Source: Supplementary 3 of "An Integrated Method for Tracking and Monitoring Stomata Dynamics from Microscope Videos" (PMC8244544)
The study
The authors film stomata on intact wheat leaves with a portable USB microscope, follow chosen stomata with an object tracker, and measure each opening with a trained segmentation network.

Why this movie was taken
It tests the system under chilling. The latest fully expanded leaf of a hydroponic winter wheat seedling (Triticum aestivum, Yangmai 16, four-leaf stage) was fixed under the microscope while the climate chamber was set from 20°C to 2°C. Single panel, natural colour, no stain or fluorescent marker. Three stomata are inside blue rectangles with a darkened interior; these appear to be the tracking boxes. Red appears to mark the segmented opening, and the number above each box appears to be its stomatal opening area in pixels; the paper does not explain this overlay. Printed clock: 20/08/07, 10:03:10 to 10:37:17, about 34 min in 391 frames (about 5 s apart on average). No scale bar. When cooling began within the clip is not stated.

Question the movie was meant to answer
Does the opening of individual stomata change during chilling, when, and is it alike in different stomata?

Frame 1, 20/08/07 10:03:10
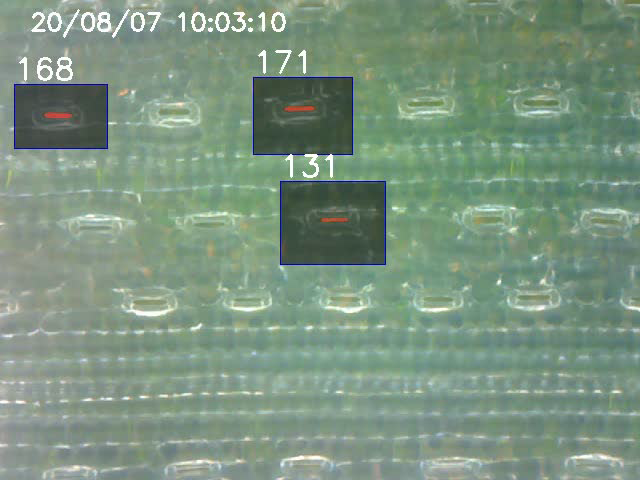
This wheat epidermis carries its stomata in files parallel to the veins, separated by bands of stomata-free long cells. In grasses, each stoma has two dumbbell-shaped guard cells flanked by two subsidiary cells. To open, the guard cells take up potassium and anions, water follows, and their bulbous ends swell, pushing the stiff middles apart. The subsidiary cells give up ions and turgor, making room. Closure reverses this exchange. Because the pore is a slit of nearly fixed length, its area mostly reports its width, and so the turgor balance between the two cell types.

The experiment asks whether cooling toward 2°C shifts that balance, and whether neighbours shift together. Cold could slow ion pumps and photosynthesis, trigger closing signals, or limit water supply from the roots; pore area alone cannot separate these.

At the start, the tracked stomata are open, with elongated pores of 168 and 171 pixels in one file and 131 in the next. Many untracked stomata also show a dark central slit, so the leaf is probably exchanging gas through much of this surface. The narrower third pore suggests that stomata already differ. Whether cooling has begun is unknown, so these values are a starting point, not a confirmed 20°C baseline.

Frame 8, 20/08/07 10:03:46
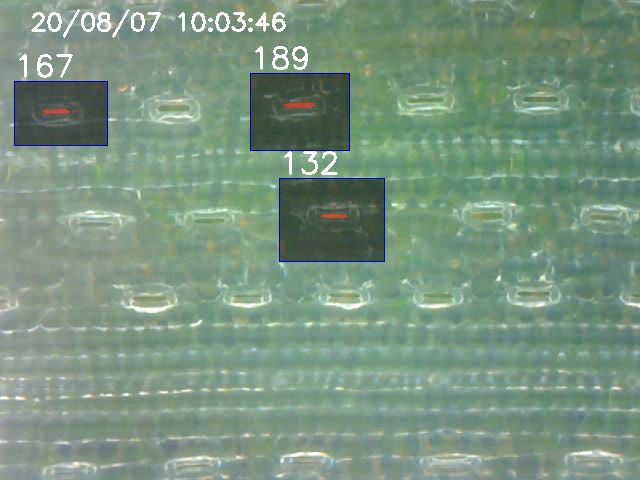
The guard cells are holding their pores open, with no shared closing response in these 36 seconds. The first tracked stoma dips to 152 but returns to 167, close to its starting 168. The third jumps from 131 to 172 and back to 141 within about 16 seconds, then ends at 132. Even in grasses, whose stomata are fast, sizeable pore movements usually take minutes because ions and water must cross guard and subsidiary cell membranes, so that jump is probably error in outlining a slit only a few pixels wide.

The second stoma is less certain: after 163 to 171 early on, it stays at 180 to 189. Its guard cells may be gaining slightly in turgor relative to their subsidiary cells, but the rise is smaller than the third stoma's jump and needs to persist. The third pore still reads smallest in most frames, which supports a real difference between stomata. Nothing here yet points to a chilling effect.

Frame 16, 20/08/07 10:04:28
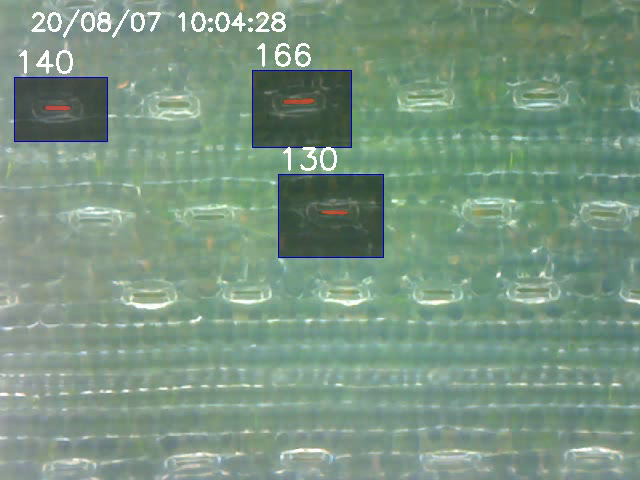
The guard cells still hold the pores open, but a slight narrowing is starting. The first tracked stoma is the clearest of the three: after 167 it reads between 120 and 152, below its opening-half-minute range, so its guard cells are probably losing a little turgor relative to their subsidiary cells. Its largest drop, 167 to 130 in about six seconds, is faster than ion and water exchange would normally allow, so outlining error contributes to the single values.

The second stoma falls unevenly from 189 to 166, back into its early range, so its apparent gain in turgor has not persisted. The third reads 169, then returns to 130, where it began. It is no longer consistently the smallest, so a real size difference between the stomata is uncertain. Neighbouring untracked stomata keep dark slits, but in most of those that can be measured the slit is a few to about 18 percent narrower than at the start. Each change alone is near the limit of measurement; their common direction hints at a cue shared across the leaf.

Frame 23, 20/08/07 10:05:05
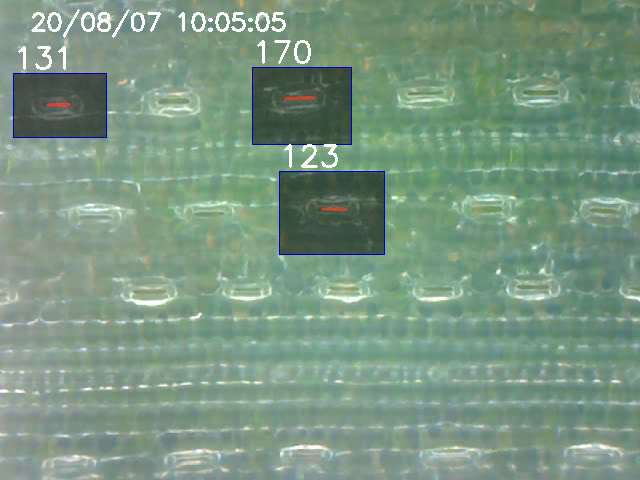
The guard cells are letting several pores narrow together, slowly, while all three tracked pores stay open. The first tracked stoma reads mostly 128 to 150, below its starting 168, and this lower level has now lasted about a minute. A brief return to 160 and a fall to 128 five seconds later show how much outlining error remains, but the average keeps falling, which fits slight guard-cell turgor loss.

The third stoma reads mostly 120 to 124 from 10:04:33, with one 134, after starting near 130. On so thin a slit this is a fraction of a pixel in width. The second fluctuates between 164 and 180 and ends at 170, essentially its starting area, so its turgor balance has not clearly changed.

The untracked stomata help here. Nearly all the measurable ones now have a dark slit about 10 to 20 percent narrower than at the start, in three different files. Small losses with the same direction across the leaf are hard to explain by outlining error and suggest a common cue, though they do not show that it is cold.

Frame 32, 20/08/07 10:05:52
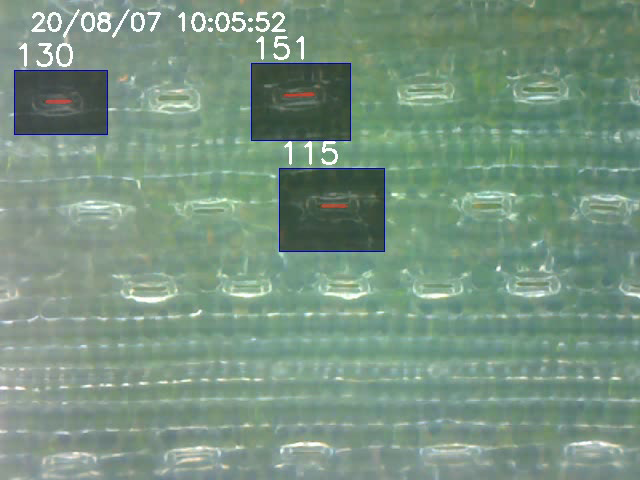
The guard cells of all three tracked stomata are now probably losing turgor relative to their subsidiary cells, although every pore is still open. The second tracked stoma slips unevenly from 170 to 151, its lowest reading so far, and so joins the narrowing. The first stays at 122 to 143 apart from a single 96 that is back to 130 five seconds later, a reversal too fast for ion and water exchange and so probably an outlining error. The third swings between 112 and 133 around a slowly falling level and ends at 115.

Untracked stomata in several files narrow alongside them, to roughly 70 to 90 percent of their starting slit width. Cell borders stay equally sharp and brightness hardly changes, so a focus change is an unlikely explanation. Ion and water loss over minutes fits this pace. The shared direction suggests a signal or water-supply change acting on the whole leaf surface, but the temperature at this moment is unknown, so a chilling response remains unproven.

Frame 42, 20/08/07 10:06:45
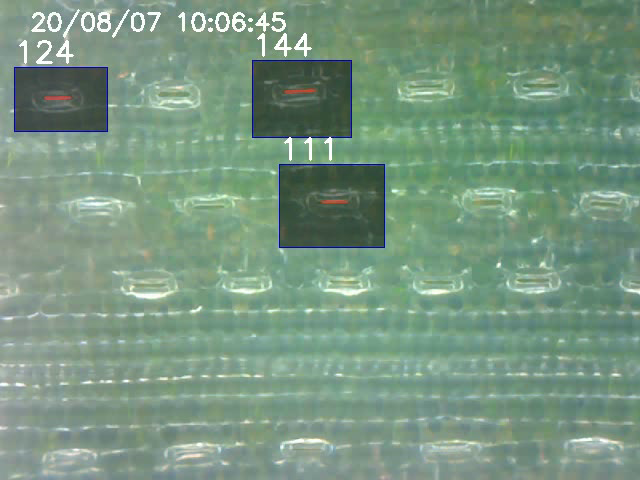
The guard cells still keep all three pores open, but they are losing turgor relative to their subsidiary cells in a gradual, shared narrowing. The second stoma stays at 140 to 155, under its early range of 163 to 189. The first ranges from 95 to 129, well below its starting 168. The third settles mostly at 108 to 116.

The third's single 79 is not closure: its outline briefly shortens along the slit, whereas a closing grass pore mainly narrows, and it reads 113 five seconds later.

The untracked stomata do the same. Their slits are down to about two thirds to four fifths of the starting width, as are the tracked areas. In the stoma between the first two, the inner guard-cell edges have moved together while the outer borders of the complex keep their spacing. That is what turgor exchange between guard and subsidiary cells should look like, and it argues against a focus change or a shrinking leaf. Cooling could be the trigger, but without a temperature record chilling cannot be named as the cause.

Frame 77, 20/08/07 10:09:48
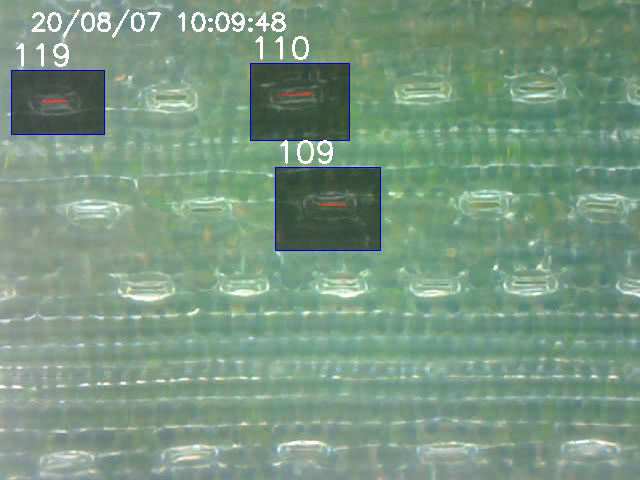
The shared narrowing is slowing in most stomata, so ion and water loss from their guard cells is probably nearing a balance with the subsidiary cells. The second tracked stoma is slowest to level off: it still reads 157 to 159 near 10:07, then falls unevenly to 110, about a third below its starting 171. A decline over minutes suits ion and water exchange.

The first stoma, in the same file, has already levelled off: it scatters between 83 and 134 around a steady level near 124. Several untracked stomata also stop narrowing clearly, with slits near two thirds to nine tenths of their starting width. The stomata therefore narrowed together but differ in when they pause.

The third reads about 110 until 10:07:27, drops to between 8 and 64 for half a minute, then returns to 113 before varying from 25 to 114. At the lowest values only short fragments of its slit are outlined, so these readings do not show closure; a thinner slit is simply harder to detect. If cooling began the narrowing, its effect has not yet progressed to closure.

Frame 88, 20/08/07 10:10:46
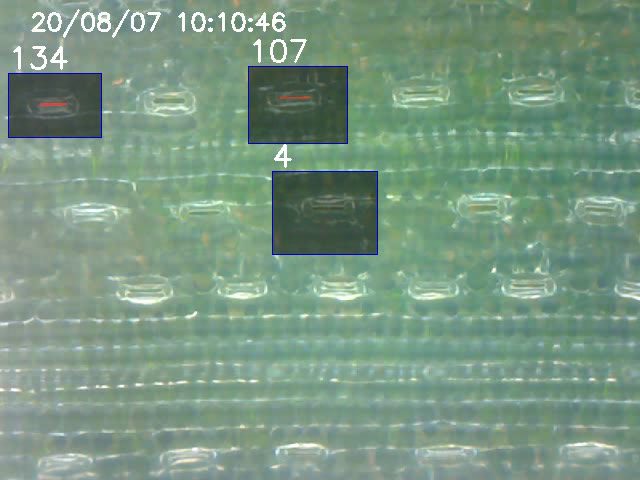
The guard cells are holding thin pores in a near-steady balance, and the third tracked stoma is probably thin enough to sit at the limit of detection rather than shut. Its readings include 33, 91, 5, 96, 0, 31, 110 and 4, and the fall from 96 to 0 takes about five seconds. Guard and subsidiary cells could hardly exchange enough ions and water to close, reopen and close that quickly. A faint slit also remains between the guard cells when little or nothing is outlined, and the 110 matches its level three minutes ago, so the failing outline need not mean further turgor loss.

The second stoma's narrowing has slowed or paused: it varies between 102 and 125, so its turgor balance is nearly steady for this minute. The first stays at 121 to 136, essentially within its recent range. The measurable untracked stomata also hold their reduced slit widths. The pause, like the narrowing before it, is thus largely shared.

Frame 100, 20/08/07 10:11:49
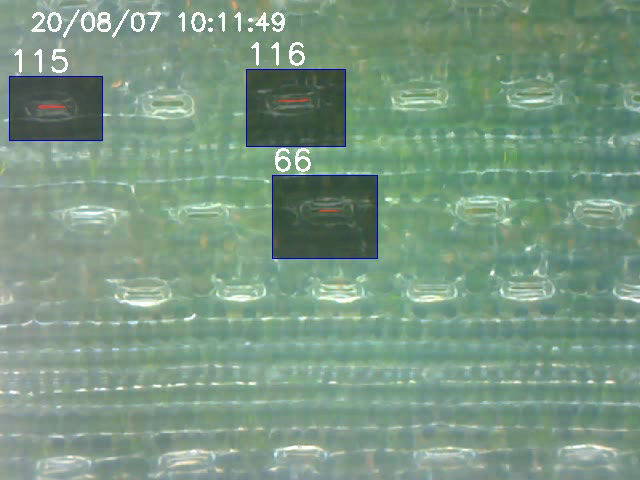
The guard cells are holding all three pores open, and their turgor balance with the subsidiary cells appears nearly steady for this minute. The third stoma is the most informative: its reading flips between 0, 98, 12, 97, 35 and 99, yet the higher values agree closely with each other. Its slit also stays faintly visible when the outline fails. The guard cells are therefore probably keeping a thin pore, slightly below the 109 to 116 read earlier, although the 66 at the end shows the outline still covers only part of it at times.

The second stoma ranges from 104 to 127 without a trend, so its pause has now lasted about two minutes, and ion and water loss from its guard cells has probably slowed. The first holds at 115 to 138, with its two lowest readings each lasting one frame. Untracked stomata stay at their reduced widths too. The leaf has thus settled at a partial, shared narrowing, and nothing in this minute carries it toward closure.

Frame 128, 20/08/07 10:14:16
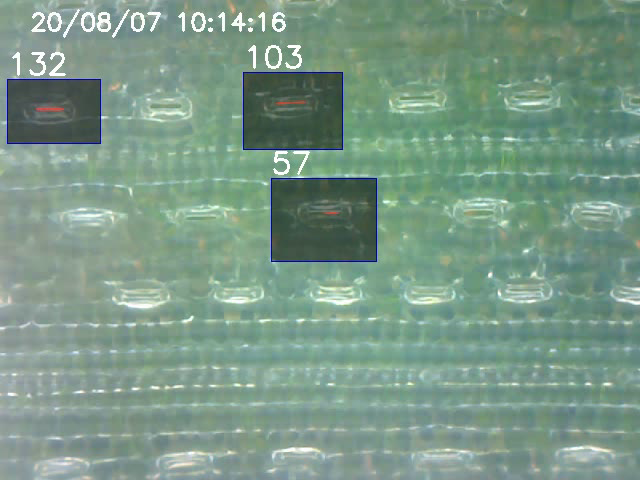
The guard cells hold their partly narrowed pores through most of this interval, and some are probably beginning to lose turgor again at its end. The first tracked stoma dips to 108 to 124 around 10:12:30 to 10:13:30, then returns to about 130, so that dip did not persist as narrowing. The second drifts from about 120 to 103, a shift close to its usual scatter.

The third is the clearest case. Its outline fails almost entirely from 10:12:57 to 10:13:34, reading 0 to 27, yet it jumps to 98 and 102 within ten seconds. The pore had therefore not closed; only its detection failed. From 102 it then falls almost steadily to 57 in half a minute, which fits turgor loss better than the earlier flicker.

Several untracked stomata also start to narrow after about 10:13, following minutes of near-constant slit width. A renewed loss of guard-cell ions and water, beginning at slightly different moments in different stomata, would explain this. Its trigger cannot be read from the images.

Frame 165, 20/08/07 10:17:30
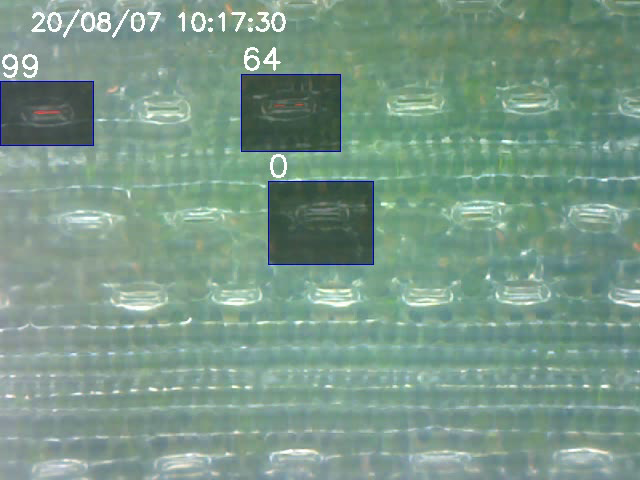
The guard cells of all three tracked stomata, and of most measurable untracked ones, are losing turgor again relative to their subsidiary cells: a second shared narrowing after the pause. The first stoma, which had held steady, drops from 129 to 105 between 10:14:47 and 10:15:19, then eases to 99 with its slit still outlined as one piece. The second falls to 77 in the first half-minute, pauses near 80, and ends at 64. Its outline has broken into fragments, so that value may understate the pore. The third declines unevenly from 56 to 0, but faint guard-cell edges persist and complete closure is not shown.

The untracked stoma between the first two goes from about two thirds to one third of its starting slit width, while its outer borders stay sharp and equally spaced, so this is not focus loss. The stomatal files have also drawn about one percent closer across the leaf, but hardly along it; slight epidermal turgor loss or a small leaf tilt could do that. Slower ion pumping, ion release or reduced water supply in the cold could all produce this narrowing, but chilling remains a likely, unproven cause.

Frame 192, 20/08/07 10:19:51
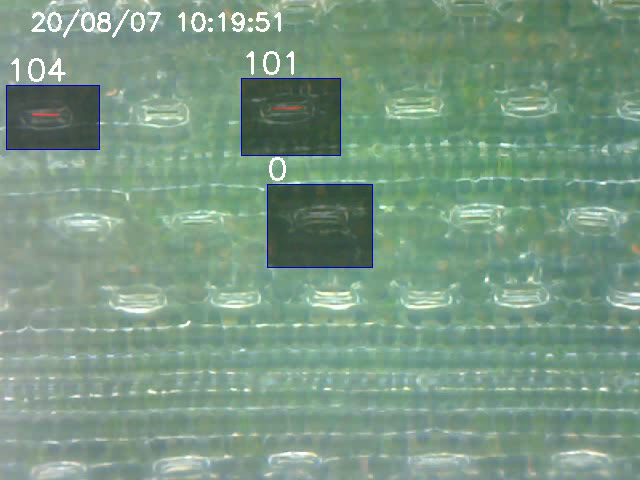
The first two tracked stomata still hold thin pores, and the guard cells of the first are probably losing a little more turgor. Its readings fall from about 107 in the first minute to about 75 in the last, mixed with brief returns to 108. It then reads 25, 6 and 14 before jumping to 104. The second lies mostly between 36 and 89 and jumps from 36 to 101 in the same five seconds. Guard cells could not reopen two pores that fast and in unison; overall brightness shifts slightly at that moment, so a change in image contrast probably restored both outlines. The low values just before it are therefore detection failures, not closure.

The third is outlined only in brief fragments of up to 32 and otherwise reads zero. Its guard cells probably hold the thinnest slit or have nearly closed it, but faint lines between them leave this unresolved. The untracked stoma between the first two keeps a dark slit near one third of its starting width. Partial, unequal narrowing therefore fits better than complete closure, with cooling only a possible cause.

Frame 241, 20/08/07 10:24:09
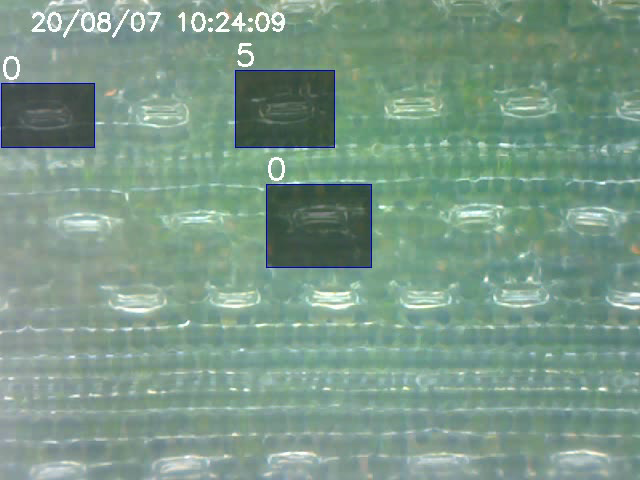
The guard cells of the first two tracked stomata have probably lost enough turgor, relative to their subsidiary cells, to bring the pores to near closure. Both read 47 at 10:20:33. Five seconds later the first reads zero and stays there, while the second reads 20 and then flickers between 0 and 22 to the end. Unlike earlier dropouts, these losses last for minutes, while cell borders stay sharp.

The step at 10:20:39 is too abrupt and simultaneous to be turgor loss alone. A thin slit vanishes from the outline once too narrow to detect, and a faint slit is still visible in both stomata just afterward. The untracked stoma between the first two shows the slower course, narrowing to about a fifth of its starting width by 10:24:09 and still holding a hairline slit. The third tracked stoma reads 10 to 14 a few times, otherwise zero after 10:20:33; it approached this state minutes earlier, so the stomata converge on a similar endpoint at different times.

When roots are chilled, a chilling-tolerant wild tomato closes its stomata and keeps shoot turgor, while cultivated tomato fails to close and wilts (PMC5318454). Closure here resembles the protective response, but its trigger remains unproven.

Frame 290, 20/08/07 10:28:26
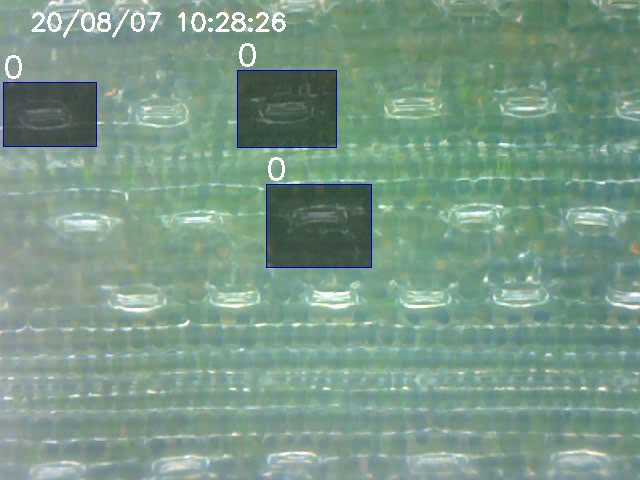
The guard cells of all three tracked stomata are staying at or near closure, and the last visible slits between untracked guard cells are still closing. The second stoma gives faint fragments of 8 and 4 until 10:24:24; every later reading is zero. The untracked stoma between the first two loses its hairline slit by about 10:26, and an untracked stoma in the next file continues to narrow. Brief dropouts recovered within seconds, so this persistence strengthens the case for real turgor loss relative to the subsidiary cells. The outer guard-cell outlines remain sharp, so loss of focus is an unlikely explanation, though a hairline pore could still go undetected.

A steady closed state is plausible in the cold. Reopening would require the guard cells to pump out protons and take up potassium again, which low temperature probably slows, while holding a pore shut needs no such renewed uptake. Continued closing signals or limited root water supply could also keep the pores shut. Zero is the floor of this measurement, so for the tracked stomata it cannot show whether guard-cell turgor is still falling or has settled.

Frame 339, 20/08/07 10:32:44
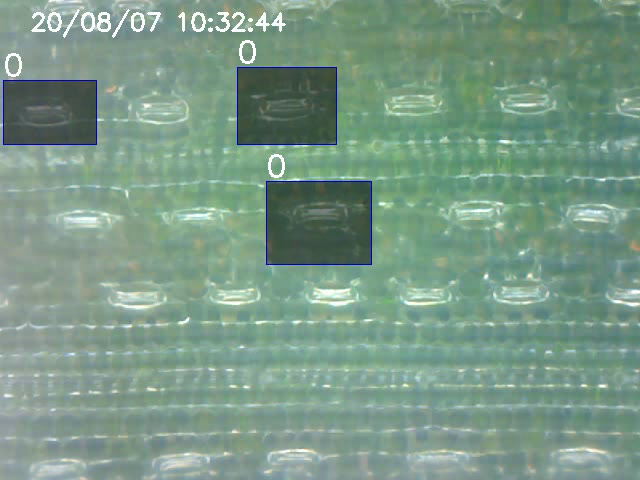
The guard cells of all three tracked stomata remain at or near closure, with only faint traces left. Almost every reading is zero; the exceptions are a 2 in the first stoma and a 7 and an 11 in the second, each lasting one frame. These are too small and brief to be reopening, but they agree with a hairline gap near the detection limit. The first stoma has now read essentially zero for about 12 minutes. A lasting cue, or cold-slowed ion uptake, is therefore more likely than a passing disturbance.

The untracked stoma between the first two keeps pale guard-cell lines without a distinct dark slit, and another in the next file loses its last slit around 10:31, so closure extends beyond the tracked stomata. Cell borders remain sharp, and the epidermis shows no obvious collapse or wilting. The stomata thus share an endpoint although their slits disappeared at different times, but the images cannot separate active closing signals from limited water supply.

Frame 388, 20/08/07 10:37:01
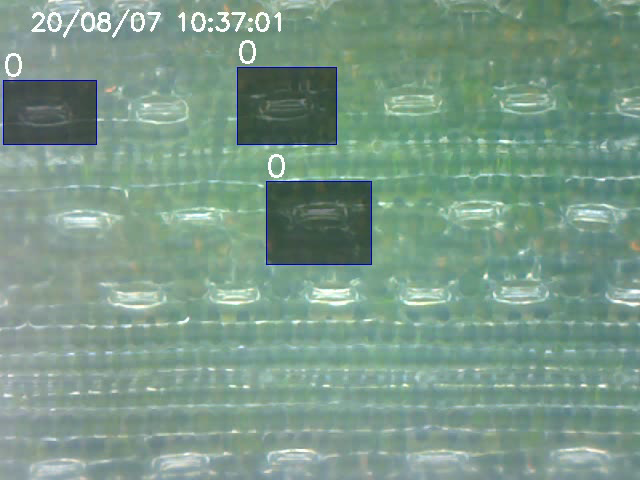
The guard cells of all three tracked stomata stay at or near closure to the end, and nothing visibly changed in these four minutes. Every reading is zero, and the first stoma has now read essentially zero for over 16 minutes. The untracked stoma beside it keeps pale guard-cell lines with no distinct dark slit. The epidermis shows no obvious collapse, so the guard cells probably lost turgor relative to their subsidiary cells without general wilting, though the files remain about one percent closer across the leaf than at the start.

Over the clip, these stomata went from open to apparently closed in two mostly shared steps: an early partial narrowing, a pause of several minutes, then a second narrowing to near closure. Individual stomata differed in how long each step took and when the slit was lost. The third's early loss is weak evidence of earlier response, because it began thinner and reached the detection limit first. Chilling remains a plausible cause, but with no temperature record, warm control or rewarming, neither cause nor reversibility is shown.

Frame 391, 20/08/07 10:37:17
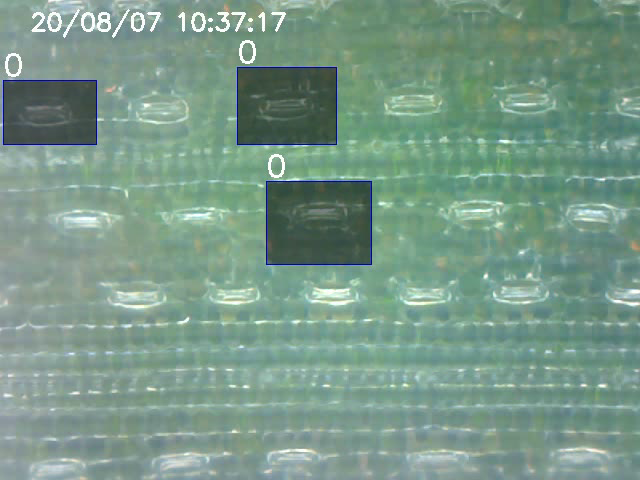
The guard cells of all three tracked stomata remain at or near closure in these last 16 seconds, with no visible change. Every reading is zero, and the pale central lines between the guard cells stay as they were, as they do in the untracked stoma between the first two. This is too short a time to expect guard cells to regain a measurable pore by ion and water uptake, so it adds little to the evidence for lasting closure beyond the first stoma's 16 minutes at zero.

The clip therefore ends with the leaf probably losing little water vapour and taking up little carbon dioxide through these pores, though gas exchange was not measured and a hairline gap could go undetected. Whether the guard cells could reopen on rewarming remains untested.

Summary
Wheat guard cells open the pore by taking up ions and water, while the subsidiary cells beside them lose turgor and make room; closure reverses this exchange. At 10:03:10 the three tracked stomata were open, with areas of 168, 171 and 131 pixels. Narrowing began within the first minutes and was shared: by about 10:06 the tracked areas and most measurable untracked slits were down to roughly two thirds to four fifths of their starting values. Most stomata then paused between about 10:08 and 10:13, the second tracked stoma levelling off last, near 110. A second shared narrowing began around 10:13 to 10:15. The third stoma's outline flickered from 10:07:30, recovered to 102 at 10:13:45, then faded to fragments. The first two read 47 at 10:20:33; the first was lost five seconds later, and the second left fragments until 10:24:24. Readings were then zero to 10:37:17 apart from three isolated values of 2 to 11. Untracked slits disappeared more gradually, some after 10:24. Near closure is the safest reading; a hairline gap could go undetected.

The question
The movie answers this partly. It clearly shows that opening changed: pores were open at 10:03:10, narrower at 10:06:45, much the same at 10:11:49, clearly thinner at 10:17:30, and essentially lost by 10:24:09 to 10:31. The course was broadly alike, in two steps with a pause, and the endpoint was alike. Timing differed in detail, such as the second stoma's slower first step. The third's early loss is weak evidence of individual timing, because it began thinner and its outline often failed. Chilling is a plausible cause, but without leaf temperature, a cooling start time or a warm control, the movie cannot establish cause or response delay; narrowing was already starting in the first minutes, so there is no stable baseline. In the companion drought movie, tracked wheat stomata also close, within about six minutes, so closure alone does not identify cold.

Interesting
First, untracked stomata in several files narrowed with the tracked ones, although some still kept a hairline dark slit at 10:24:09 that was gone by 10:31. The guard cells probably respond to a cue shared across the leaf. I am confident of widespread narrowing, less so of full closure. Segmenting every stoma alongside porometry would test it.

Second, the pause between the two narrowing steps appears in tracked areas and in several untracked slits, so it is probably not outlining error. Guard cells may lose ions in stages, or follow stepped cooling or two successive cues. Confidence in the pause is moderate, in its cause low. Logged leaf temperature, plus ABA-deficient or anion-channel mutants where available, could separate these.

Third, stomatal complexes kept their outer width as pores closed, but the files drew about 1.3 percent closer across the leaf between about 10:08 and 10:21, with little change along it. Slight epidermal turgor loss or a small leaf tilt could explain this, and the first narrowing step came before it. Chilled roots take up less water in other species, and leaf water potential and stomatal conductance fall (PMC11922318), though over days. Measuring leaf water potential and guard- and subsidiary-cell turgor, while cooling roots or shoots separately, could distinguish active closure from limited water supply.

